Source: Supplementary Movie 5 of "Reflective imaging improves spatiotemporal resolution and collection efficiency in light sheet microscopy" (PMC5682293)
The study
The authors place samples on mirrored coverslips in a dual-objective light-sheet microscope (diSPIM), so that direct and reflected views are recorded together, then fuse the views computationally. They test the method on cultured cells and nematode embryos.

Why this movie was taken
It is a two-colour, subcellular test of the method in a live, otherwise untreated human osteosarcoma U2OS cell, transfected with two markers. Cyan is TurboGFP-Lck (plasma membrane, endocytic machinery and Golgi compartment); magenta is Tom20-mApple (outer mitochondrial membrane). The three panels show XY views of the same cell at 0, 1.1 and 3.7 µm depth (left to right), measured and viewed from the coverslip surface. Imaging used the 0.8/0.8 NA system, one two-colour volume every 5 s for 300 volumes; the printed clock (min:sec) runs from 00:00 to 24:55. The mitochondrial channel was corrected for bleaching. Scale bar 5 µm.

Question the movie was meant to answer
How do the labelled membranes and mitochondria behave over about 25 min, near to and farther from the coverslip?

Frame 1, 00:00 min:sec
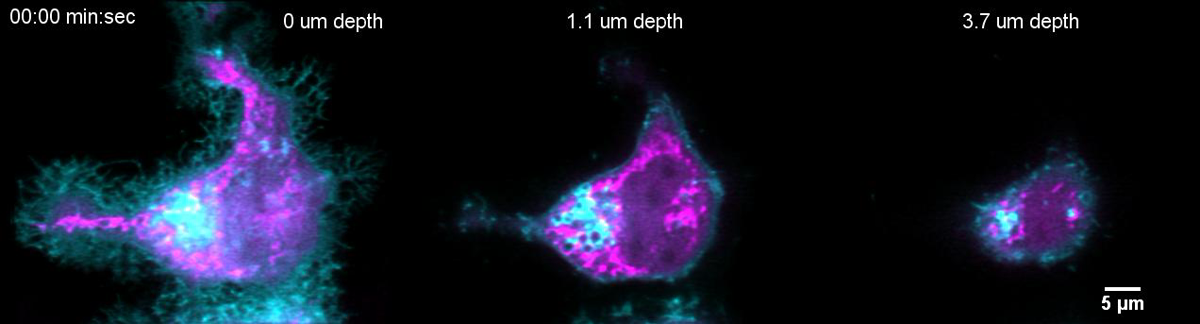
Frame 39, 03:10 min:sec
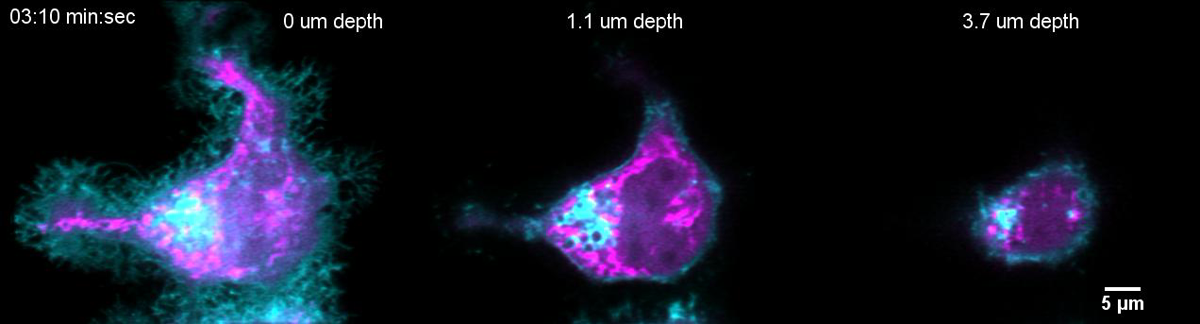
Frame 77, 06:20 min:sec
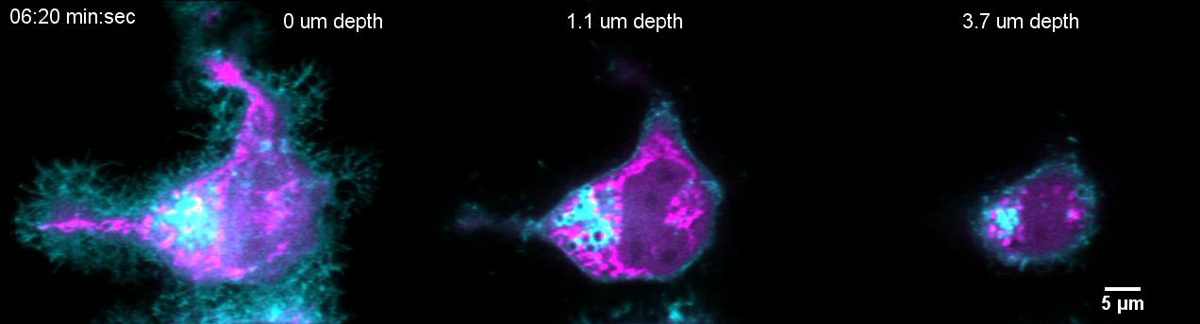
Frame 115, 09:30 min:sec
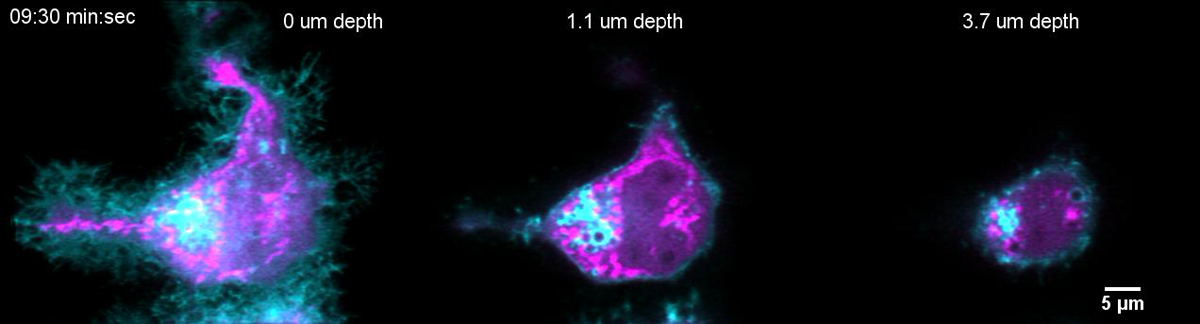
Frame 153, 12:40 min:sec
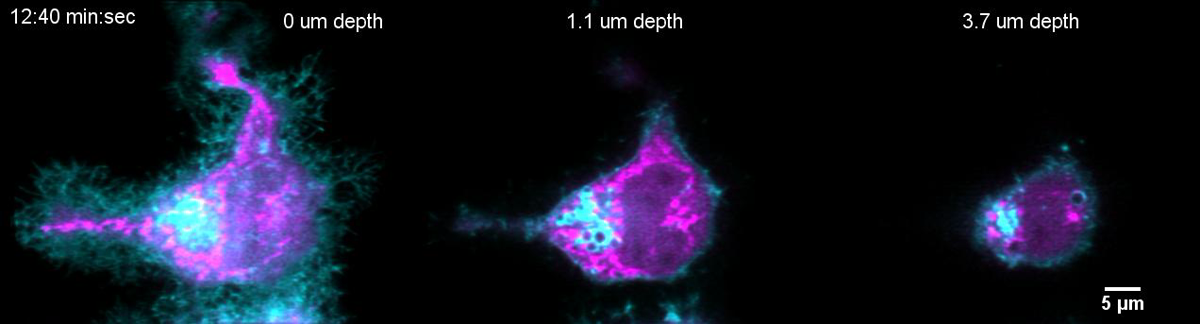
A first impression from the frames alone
The nucleus backs away from the thinning arm, and the notes miss this. Seen: in the 1.1 µm close-ups, the nuclear edge facing the upper arm moves steadily toward the cell body, by roughly 2 µm by eye. The upper dark nucleolus-like patch shifts the same way by about 1 µm or more, and the lower one shifts less. The mitochondria-filled cone between nucleus and arm gets longer. The largest juxtanuclear vacuole shifts only about 0.5 µm and the basal fringe stays in place, so stage drift is a poor explanation. Inference: the nucleus is translating, rotating or changing shape as the arm withdraws, perhaps re-centring as tension along that arm is lost. The notes treat organelle motion as purely local, so this would be a slow coordinated movement linking arm and nucleus. A change in nuclear height through a fixed plane could mimic part of it.

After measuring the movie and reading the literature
Nucleus shifts and shortens as cell side retracts
In one cultured bone-cancer cell (1 of 1), the arm-facing edge of the nucleus moved about 1.2-1.8 µm inward over 25 minutes while the neighbouring cell edge also retracted; what moved it was not tested.

What could not be tested comes first: this is one cell, with no perturbation, no full volumes and no replicate. Cause is untested, and the timing check did not favour the explanation I prefer.

The arm-facing side of the nucleus does move toward the cell body, but by less than claimed. The report took the coverslip fringe as fixed. It is not: 4 of 4 fringe regions slide 0.4-0.5 µm in the same direction, a common drift of 0.44 µm. After subtraction, the arm-facing rim still moves 1.2-1.8 µm in 25 min at 4 of 4 columns, and 5 of 5 nuclear landmarks move the same way: the upper dark patch 1.3 µm, the lower one 0.4 µm along the arm axis. The tracker recovered an imposed 1 µm shift. The mitochondrial cone lengthens only 0.4-0.7 µm, depending on threshold.

The movement is not rigid. The upper-to-lower patch distance falls from 12.0 to 11.1 µm, though a lower-left patch moves 1.1 µm and spoils a simple gradient.

A nucleus changing height through a fixed plane was the serious rival. Sections at 1.1 and 3.7 µm change area in opposite ways, so height change is present. Yet in Movie 6, the same cell projected through depth, the upper rim moves 1.3 µm after drift correction. The lower nucleus there shows almost no movement for most of the movie, under overlying mitochondria, so confirmation covers the upper side only.

What accompanies it? The membrane shoulder beside the nucleus retracts 1.6 µm. The soma section shifts 0.80 µm at one threshold, matching the 0.79 µm mean nuclear shift, but about 0.53 µm at a higher threshold; movement within the soma is not excluded. The neck had done 74% of its narrowing by about frame 105, the rim 36%, and the shoulder only 13%. So the neck does not share the rim's time course, and the shoulder does not lead the rim. Short-interval changes do not correlate in either pair. I still favour shared retraction of that side of the soma, at about 0.55, as inference.

The source paper does not report it in the text passages searched or in Fig. 3. The principle is known: nuclear edges move with adjacent cell edges, and nucleus and cell body are coupled in U87 glioma cells. What remains is one more instance. Full volumes with a lamin or H2B label, tracked against the fringe, would separate carriage by the soma from active re-centring.

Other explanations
1. Nucleus re-centres as arm tension is lost (first reader). About 0.2. For: same direction over the same 25 min; the neck narrows first; some movement within the soma is not excluded. Against: the neck had done 74% of its narrowing by about frame 105, the rim 36%; the rim then continued (59, 75, 89%) while the neck slowed (78, 83, 95%); interval changes do not correlate (rho -0.16, p 0.58).
2. Height change through a fixed plane, as main cause. About 0.1. For: the 1.1 µm section shrinks (420 to 384 µm2) while the 3.7 µm section grows (185 to 199 µm2); a ring vacuole becomes prominent at 3.7 µm, a ring having been selected at 2.8 µm in volume 1 (Fig. 3e). Against: the depth projection shows the upper-rim shift. It may contribute, and could affect the lower patches, for which the projection does not confirm movement.
3. Stage drift: explains 0.44 µm in y only.
4. Bleach correction: nuclear haze rises 93 to 115 grey levels. Rim was measured at a per-frame half-level and patches by normalised correlation, so it is unlikely to make the shift.
5. Pure rotation: -1 to -4 deg, non-monotonic.
Items 3-5 and unlisted causes share about 0.15.

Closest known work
PMC8730821 (opened at keyword passages), Viscous shaping of the compliant cell nucleus: nearest. Reviews evidence that nuclear edges move in the same direction as nearby moving cell edges, and that nuclear shape changes only where an adjacent cell edge moves perpendicular to it. Same: nuclear edge and adjacent cell edge move the same way. Differs: mostly planned tests in fibroblasts and other cells; here one U2OS cell beside a thinning arm, and the cell edge did not lead.
PMC3972233 (opened at keyword passages), glioma cells on stripes: nucleus and cell centroid strongly coupled in U87, not in C6; U87 coupling is driven by actomyosin. Same: nucleus shifts with the cell. Differs: patterned cells, hours, longer distances.
Not read: Tocco et al. 2018 (PMC5673577, not in the collection) and Alam et al. 2015 (PMC4457156, not opened), both cited by PMC8730821.
Left as new: only a further single-cell instance.

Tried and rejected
Gaussian fitting of dark patches: noisy, replaced by correlation tracking. Fixed fringe: rejected. Clear cone lengthening: not supported. Rotation as main motion: rejected. Rim-neck and rim-shoulder interval correlations: none (no positive control, so weak evidence). Shoulder leading the rim: came out against. Movie 6 lower nucleus: first values were contaminated by the printed scale bar; remeasured at about 0 to 0.16 µm gross until the last time point (0.66) in one window, and poor matches in the other. Movie 6 drift: right fringe matched poorly (NCC 0.77, dx -0.73) and enters the drift mean, so x is uncertain; y is consistent at 0.40-0.46. Movie 6 rim column 245 (2.8 µm) discarded for a jump over 1 µm. Several membrane lines jump by over 2-3 µm and were not used; a second shoulder line reads 3.7 µm but jumps by 2 µm. First phase-correlation script failed.

